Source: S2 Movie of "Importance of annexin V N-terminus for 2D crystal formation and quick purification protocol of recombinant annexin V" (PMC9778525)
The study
Annexin V binds negatively charged phospholipid membranes in a Ca2+-dependent manner and forms trimers that assemble into 2D crystals. In the known p6 (six-fold) lattice (unit cell a = b = 17.7 nm, γ = 60°), additional "non-p6" trimers can sit in the gaps. The authors use high-speed atomic force microscopy (HS-AFM) to compare recombinant human annexin V, made in E. coli, with and without an N-terminal His-tag.

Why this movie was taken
It shows the protein without any residual tag amino acids; a companion movie shows the His-tagged protein. No cells are present: 1 µM annexin V was added to a lipid layer (DOPC:DOPS:biotinyl-DOPE 7:2:1) on mica with 2 mM CaCl2 and imaged in solution in tapping mode. There is no fluorescent marker; the image is a false-colour height map (z-scale 5 nm; brighter is presumably higher). Single panel, 100 × 100 nm (106 × 106 pixels), 0.5 s per scan, 71 s in total, played at ×4 speed; the clock is printed top left.

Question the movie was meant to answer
How is the lattice of untagged annexin V arranged, and does its arrangement or occupancy change over time?

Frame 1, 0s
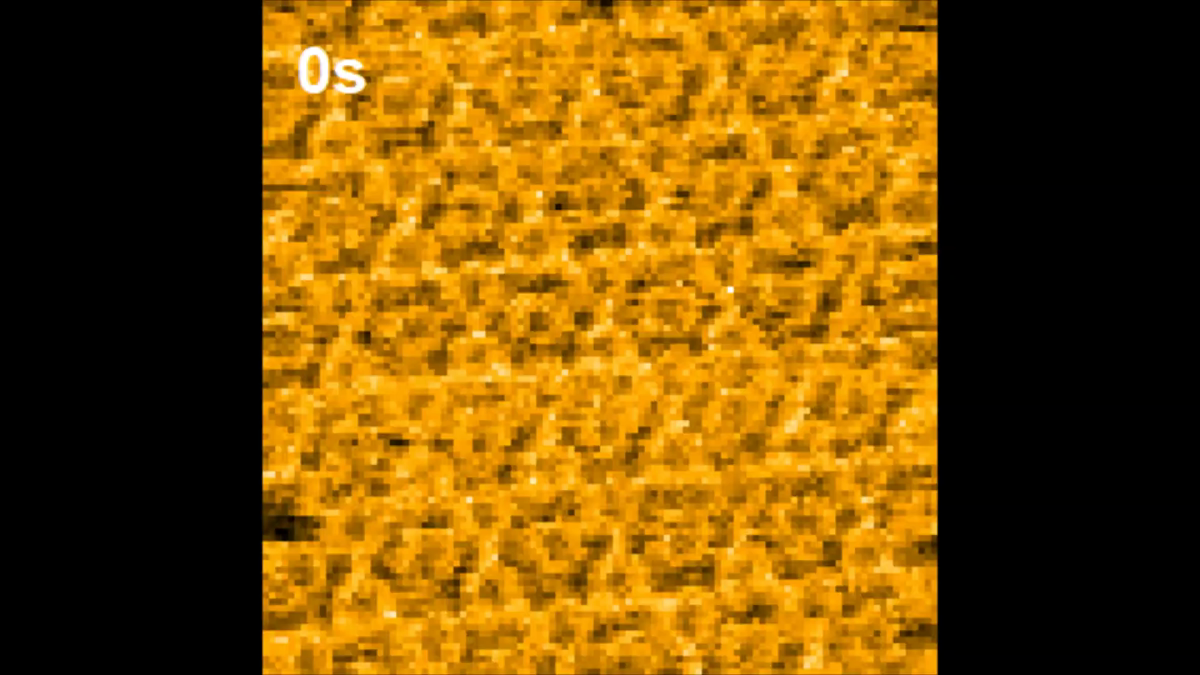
Annexin V has coated the supported lipid layer in a nearly continuous sheet, already assembled when the recording starts. Each soluble monomer binds membrane through Ca2+ bridging its convex face to lipid headgroups, chiefly phosphatidylserine, supplied here by the 20% DOPS. From other work, bound monomers associate into trimers, and trimers pack side by side into a 2D crystal; in cells, such arrays are thought to stiffen membrane and help reseal tears. In the p6 lattice, trimers form a honeycomb-like framework whose gaps can each hold an additional, less constrained non-p6 trimer (PMC6957514). Without tag residues, the experiment can ask how the protein's own contacts set this arrangement and whether gap trimers stay, rotate or exchange.

At 0 s, raised protein ridges enclose repeating units about 19 nm apart, close to the 17.7 nm p6 cell. Every gap that can be followed contains protein ringed by dark grooves, as expected for non-p6 trimers, although noise in this single scan hides individual subunits and orientations. One markedly deeper pit is cut by the left edge of the field. It lies some 8–9 nm from the nearest gap centre, beside a framework trimer, so it is more likely a defect in the framework or the lipid below than a gap that lacks its trimer. Later scans can show whether it fills.

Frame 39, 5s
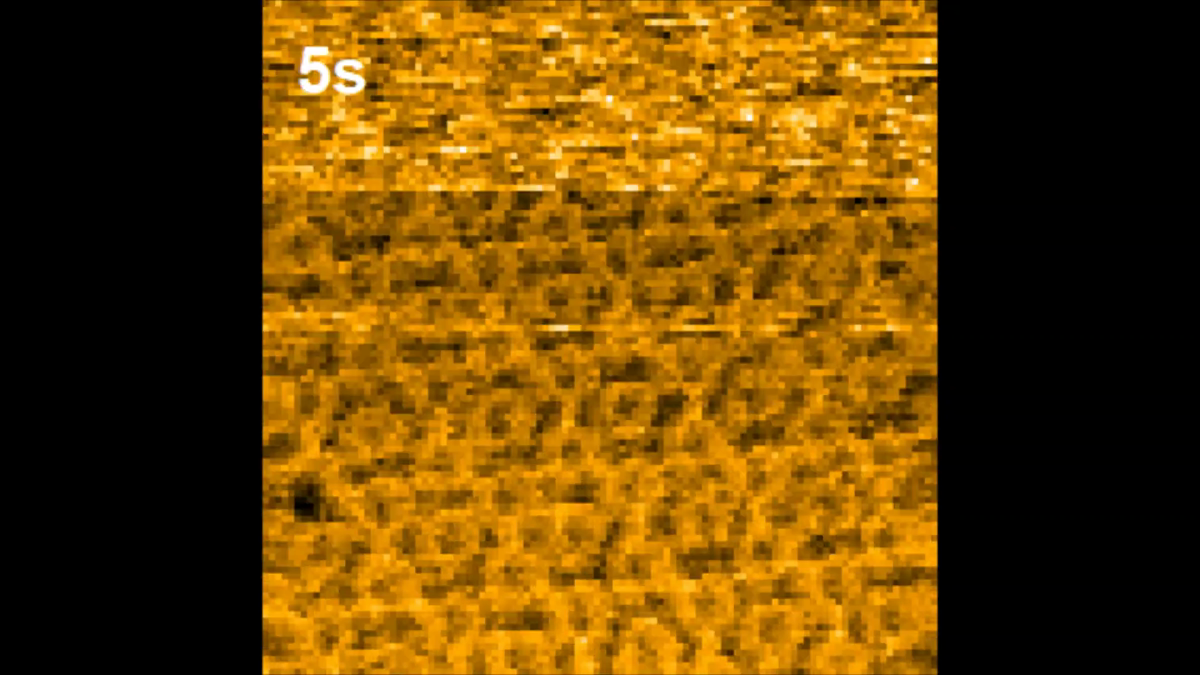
The annexin V lattice holds together over these 5 s, with no visible sign of melting, rearrangement or loss of neighbouring units. Its contacts evidently outlast many passes of the tip. Where tracking is good, ridges still enclose the same repeat and units still contain protein, often as a small ring around a central dip, as expected for a gap trimer; these could still rotate or exchange between scans unnoticed. The abrupt bands across the sheet follow scan lines, so they reflect tip tracking, not height changes in the protein.

The deep pit persists and moves about 3–4 nm together with the surrounding units, so it is a fixed defect in the sheet carried by drift. It sits beside a framework trimer, about 4 nm from that trimer's centre and 7–8 nm from the nearest gap centre, whose own ring is intact. It stays deep despite 1 µM protein in solution, so neither incoming nor neighbouring protein has filled it. Its opening, some 6–7 nm across on average, widens and narrows between scans, which changing tip contact could explain without any protein moving.

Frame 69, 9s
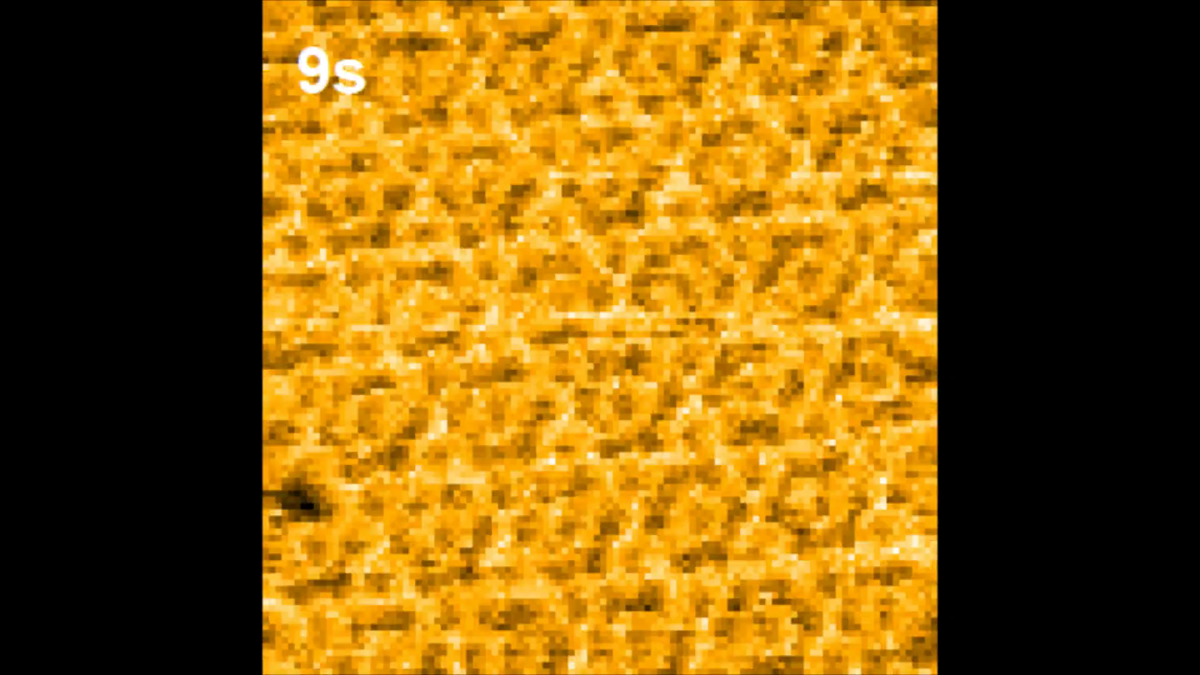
The annexin V lattice stays assembled, and its single obvious defect remains open. At 9 s most of the sheet is resolved in one scan, with ridges still enclosing units about 19 nm apart, each retaining a ring of protein inside dark grooves. The sheet's overall brightening is an imaging offset, not added protein. At this repeat the field holds about 32 p6 cells. The pit lies on the framework and not in a gap, so no gap away from the edges looks empty, although rotation or exchange of gap trimers remains unresolved.

The defect is deep in every scan and now barely drifts. Its opening widens and narrows between scans and is about as wide at 9 s as at 5 s or wider, so the narrowing seen earlier was probably tip-contact variation, not partial filling. The surrounding lattice probably stops membrane-bound trimers from diffusing in, so refilling would need monomers from solution to bind and assemble inside. A local lipid defect or tip displacement could also keep it empty.

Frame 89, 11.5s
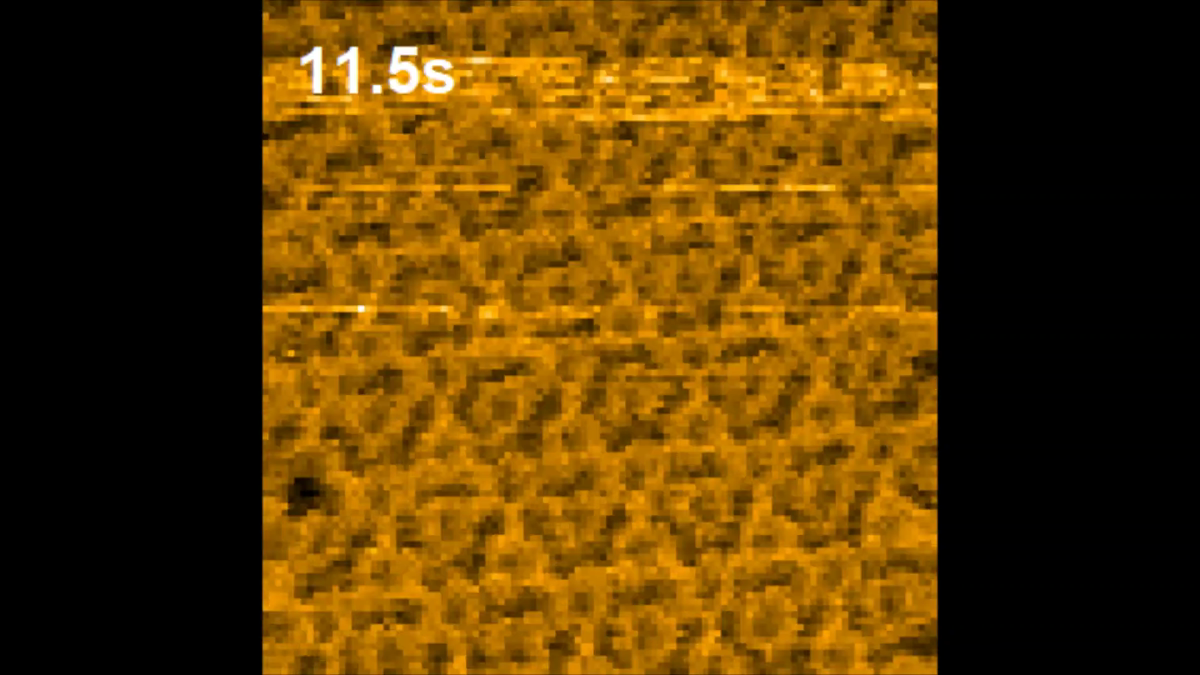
Annexin V held its lattice unchanged over these 2.5 s. Rows of units stay in nearly the same register, shifting by only a nanometre or two, so drift is slight and no trimers visibly slide past one another. The sheet's dimming at 11 s and its bright bands are tip-tracking changes, not height changes in the protein.

By 11.5 s the framework is clearer: raised protein meets at roughly triangular junctions, probably the p6 trimers, around grooved, ring-like units about 19 nm apart that fit gap trimers. The grooves suggest these central trimers touch their neighbours only loosely. Ring outlines vary between scans, but a few noisy scans cannot separate turning trimers from noise.

The defect remains deep, its opening still fluctuating, and keeps its place beside a framework trimer while the gap ring next to it stays whole. Loss of some framework protein there, or damage to the lipid below, therefore fits better than a missing gap trimer.

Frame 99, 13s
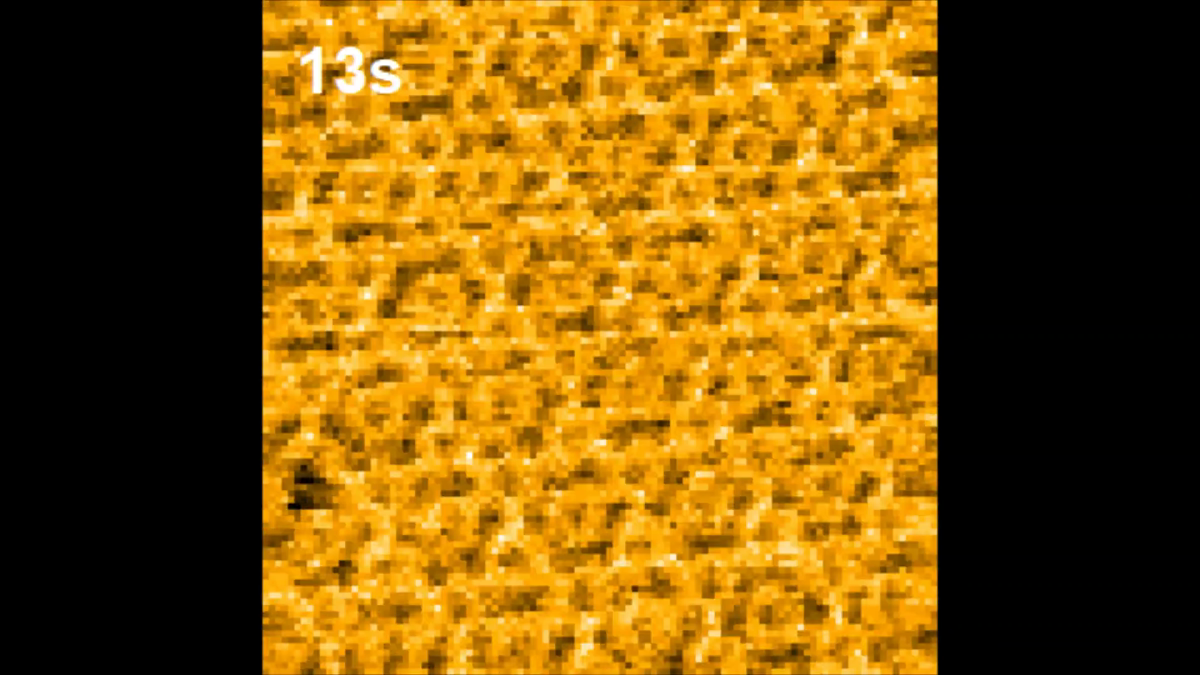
Annexin V kept the same lattice through this interval, with no lasting rearrangement or change in occupancy visible. Much of the sheet is hard to read at 12 s, yet averaging over the repeat recovers the same lattice beneath the streaks, and by 12.5 s rings of protein inside dark grooves are plain again in nearly the same rows, about 19 nm apart. The trimers therefore stayed packed, and what failed was tip contact. The noisier texture at 13 s likewise hides subunits but leaves the repeat recognizable.

The defect also stayed in place, and its apparent widening at 13 s falls within its earlier fluctuations. Protein around it neither closed the opening nor broke away to enlarge it, so it is locally stable on this timescale, probably because neighbouring trimers are held by several lateral and Ca2+-dependent membrane contacts. The rings keep their sites, but these scans cannot tell whether gap trimers turn within them or exchange with identical ones.

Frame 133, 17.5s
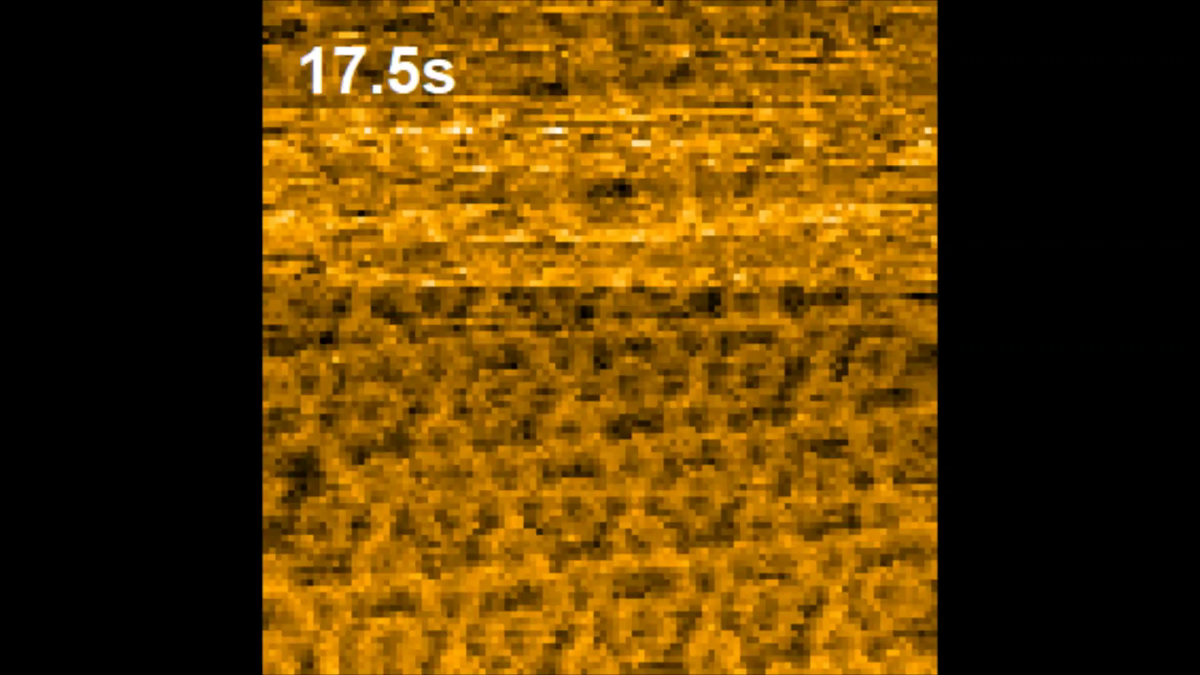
Annexin V kept its lattice and its long-lived vacancy through these 4.5 s, with no lasting loss or gain of trimers. Where the tip tracks well at 17.5 s, ring-like units sit about 18 nm apart along each row. Successive rows are offset by about half a unit, as six-fold packing predicts, which strengthens the reading that the rings are protein in p6 gaps. The old vacancy looked shallower at 15–16 s but was deep again by 16.5 s and is still open at 17.5 s. Its depth therefore fluctuates without a trimer settling in, and the framework around it has not come apart.

A small dark spot, about 6–7 nm across, appears in the upper sheet at 17.5 s where no comparable pit was visible at 16.5 s. It could mark a gap trimer leaving or being displaced, but it lies in a band of unstable tip contact, so an artifact is likelier unless it persists.

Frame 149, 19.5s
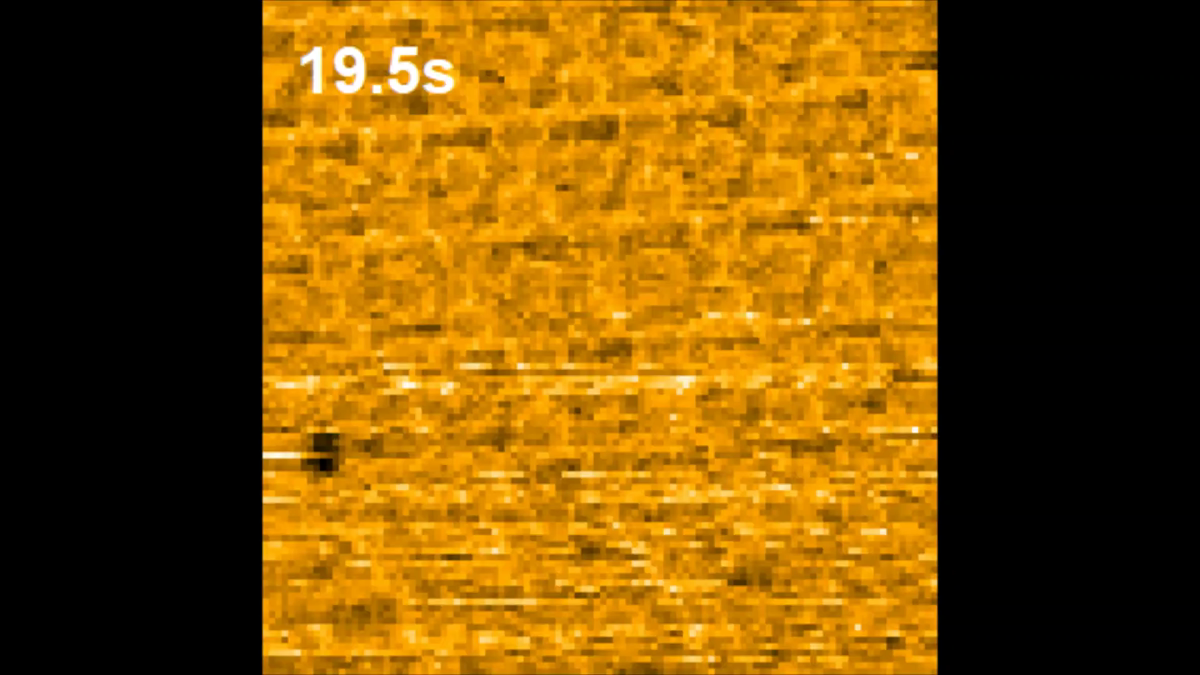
Annexin V kept its lattice and filled gaps through these 2 s, but its old defect changed position within the crystal. Up to 17.5 s the pit lay above one gap ring, about 7 nm from that ring's centre. At 18 s it appears abruptly shifted, and the lattice readable from 18.5 s places it below a different ring, on another side of the same kind of framework site. The displacement relative to the lattice is about 6 nm, larger than drift can explain, because drift carries pit and trimers together. The two positions are roughly a third of a turn apart about the framework trimer. A neighbouring subunit probably moved into the old hole and opened another, or an incomplete framework trimer turned. A sudden change in tip shape at the same moment could contribute to the shift. The pit is still deep, with an opening about 5–6 nm across at 19.5 s, so the move filled nothing.

The small pit in the upper sheet is gone by 18 s and does not return, and was probably a tip-contact artifact. Lattice detail fades from 18 s in bands that follow scan lines, but the same repeat persists beneath, so the crystal is not melting.

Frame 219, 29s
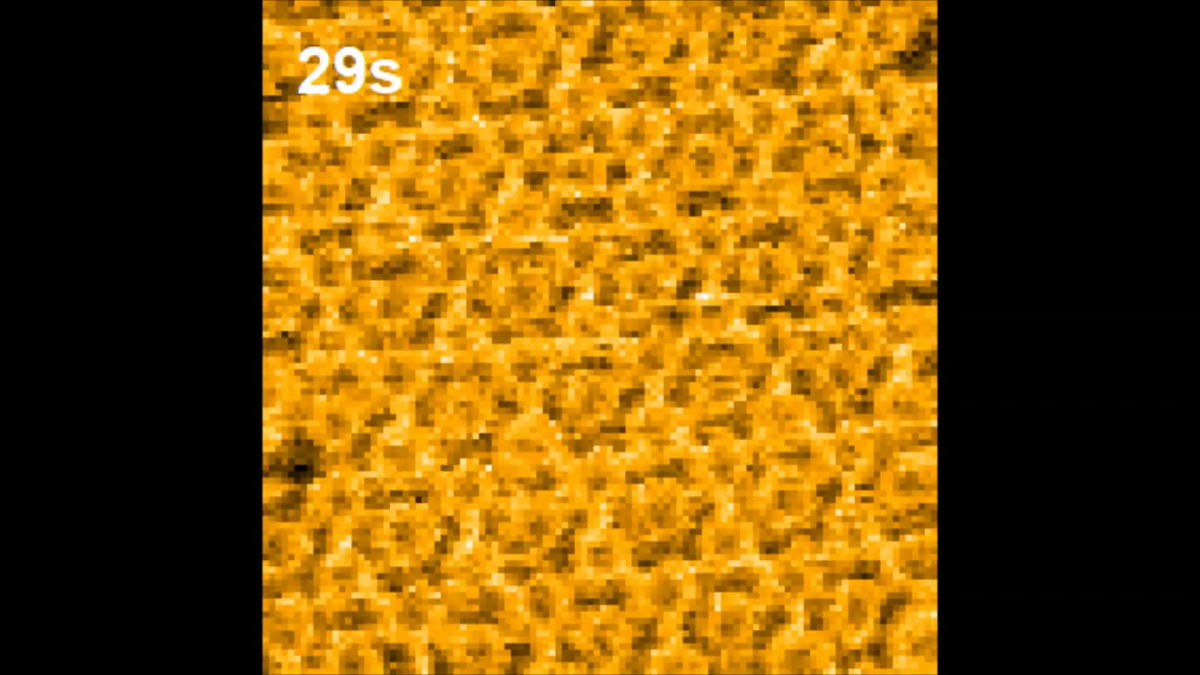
Annexin V kept its p6-like lattice over these 9.5 s. The repeat can be recovered in every scan, and between 26.5 and 27 s grooves and rings sharpen across nearly the whole field. So sudden and general a gain reflects better tip contact, not trimers crystallizing. At 29 s, ring-like units stand about 19 nm apart in half-offset rows, and the gaps still hold protein with a central dip. A trimer's own central depression could produce this ring. So could turning: in other work gap trimers flip between two orientations after tens of milliseconds, well within one scan (PMC6255864).

The old defect stays open and keeps the position it took at 18 s. It lies about 3 nm from the centre of a framework trimer and 8–9 nm from the nearest gap, with no ring forming inside. Missing framework protein, or a hole in the lipid there, therefore fits better than a missing gap trimer. A second dark patch sits at the upper right edge, clearest at 28–29 s. It is too close to the border to be judged, but may be another defect reaching into the field.

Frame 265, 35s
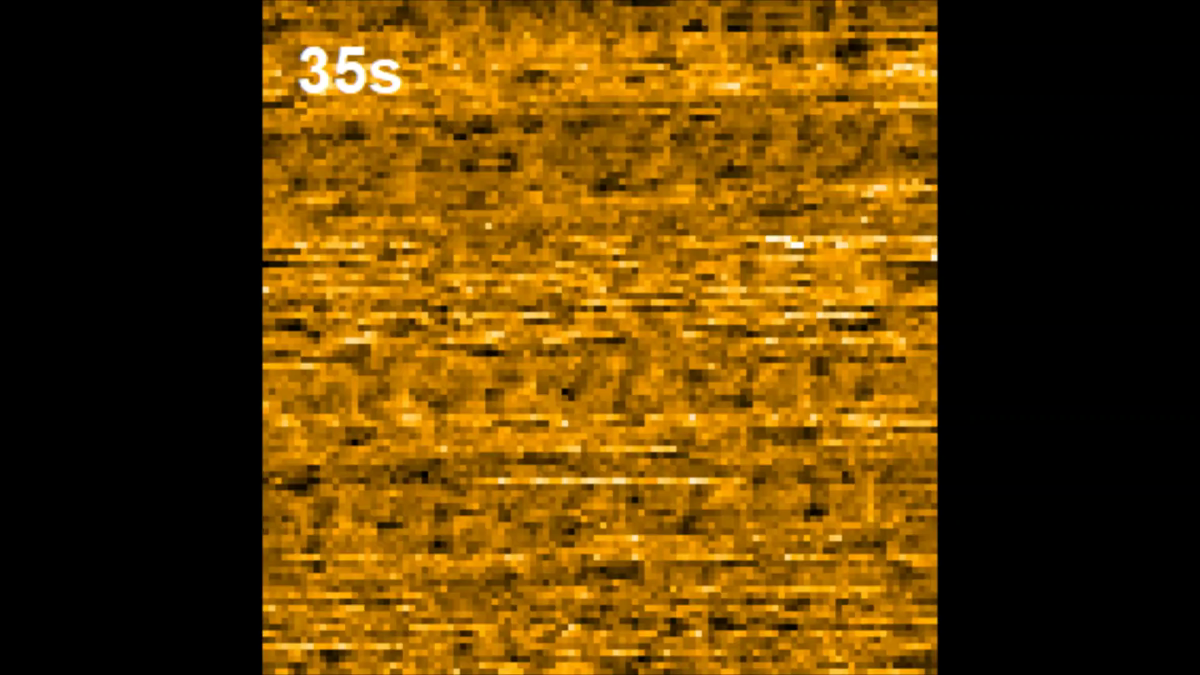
Annexin V is clearly ordered at 30–31 s: raised, roughly triangular junctions, probably the p6 trimers, surround grooved, ring-like units with central dips in half-offset rows. This strengthens the reading that the gaps hold non-p6 trimers, although rotation and exchange remain unresolved. From 31.5 s contrast fades and streaks along scan lines hide much of the sheet by 35 s. The same repeat can still be recovered from every scan, including that at 35 s, so the crystal has not melted.

The whole sheet now drifts fast, roughly 10 nm toward the left between 33.5 and 35 s. The old defect, deep through 33.5 s and already cut by the left edge, is carried out of the field, so its disappearance does not mean that protein filled it. The upper right patch is carried in by the same drift: it stands just inside the edge at 34 s and some 10 nm farther in by 35 s, as deep as the old defect. It is therefore a second real gap in the protein sheet, not a contact artifact, and it too lies beside a framework trimer and not at a gap centre.

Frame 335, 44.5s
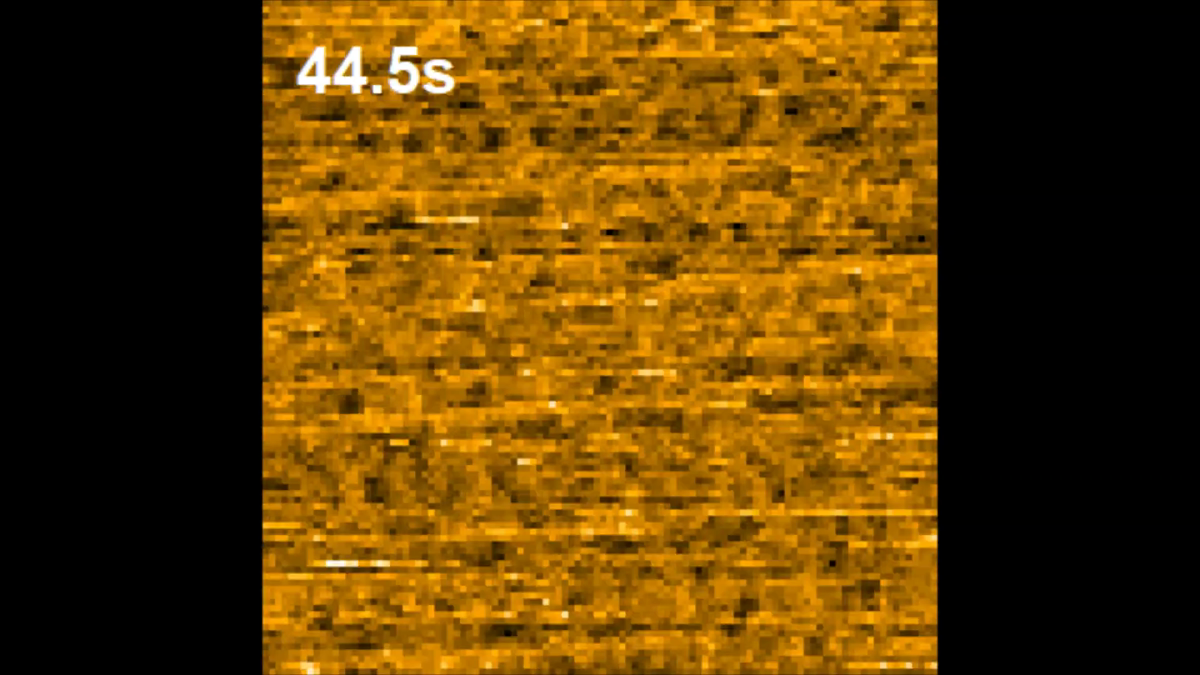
Annexin V still holds its p6-like crystal: after the streaked scan at 35 s, rings and grooves are plain in the lower sheet by 35.5–36.5 s and almost everywhere by 38–39.5 s. Ring-like units again stand about 19 nm apart in half-offset rows. Detail fades again from 41 s, with one well-resolved scan at 42 s, yet averaging over the repeat still recovers the lattice in every scan, including 44.5 s. Tip contact is what varies, while the trimers stay packed.

At 39.5 s, protein rings roughly 10 nm wide, about the known size of a trimer, sit inside grooves in every resolved gap, so occupancy by non-p6 trimers is high. Uneven ring outlines in single scans still do not reveal rotation.

The second defect stays deep through 38 s while drift carries it to the upper edge, and it then leaves the field. Protein did not fill it in those 4 s. The old defect had already drifted out, so neither loss from view reports repair. The dark spot inside the sheet at 42.5 s lies in an unstable band and is not convincing trimer loss.

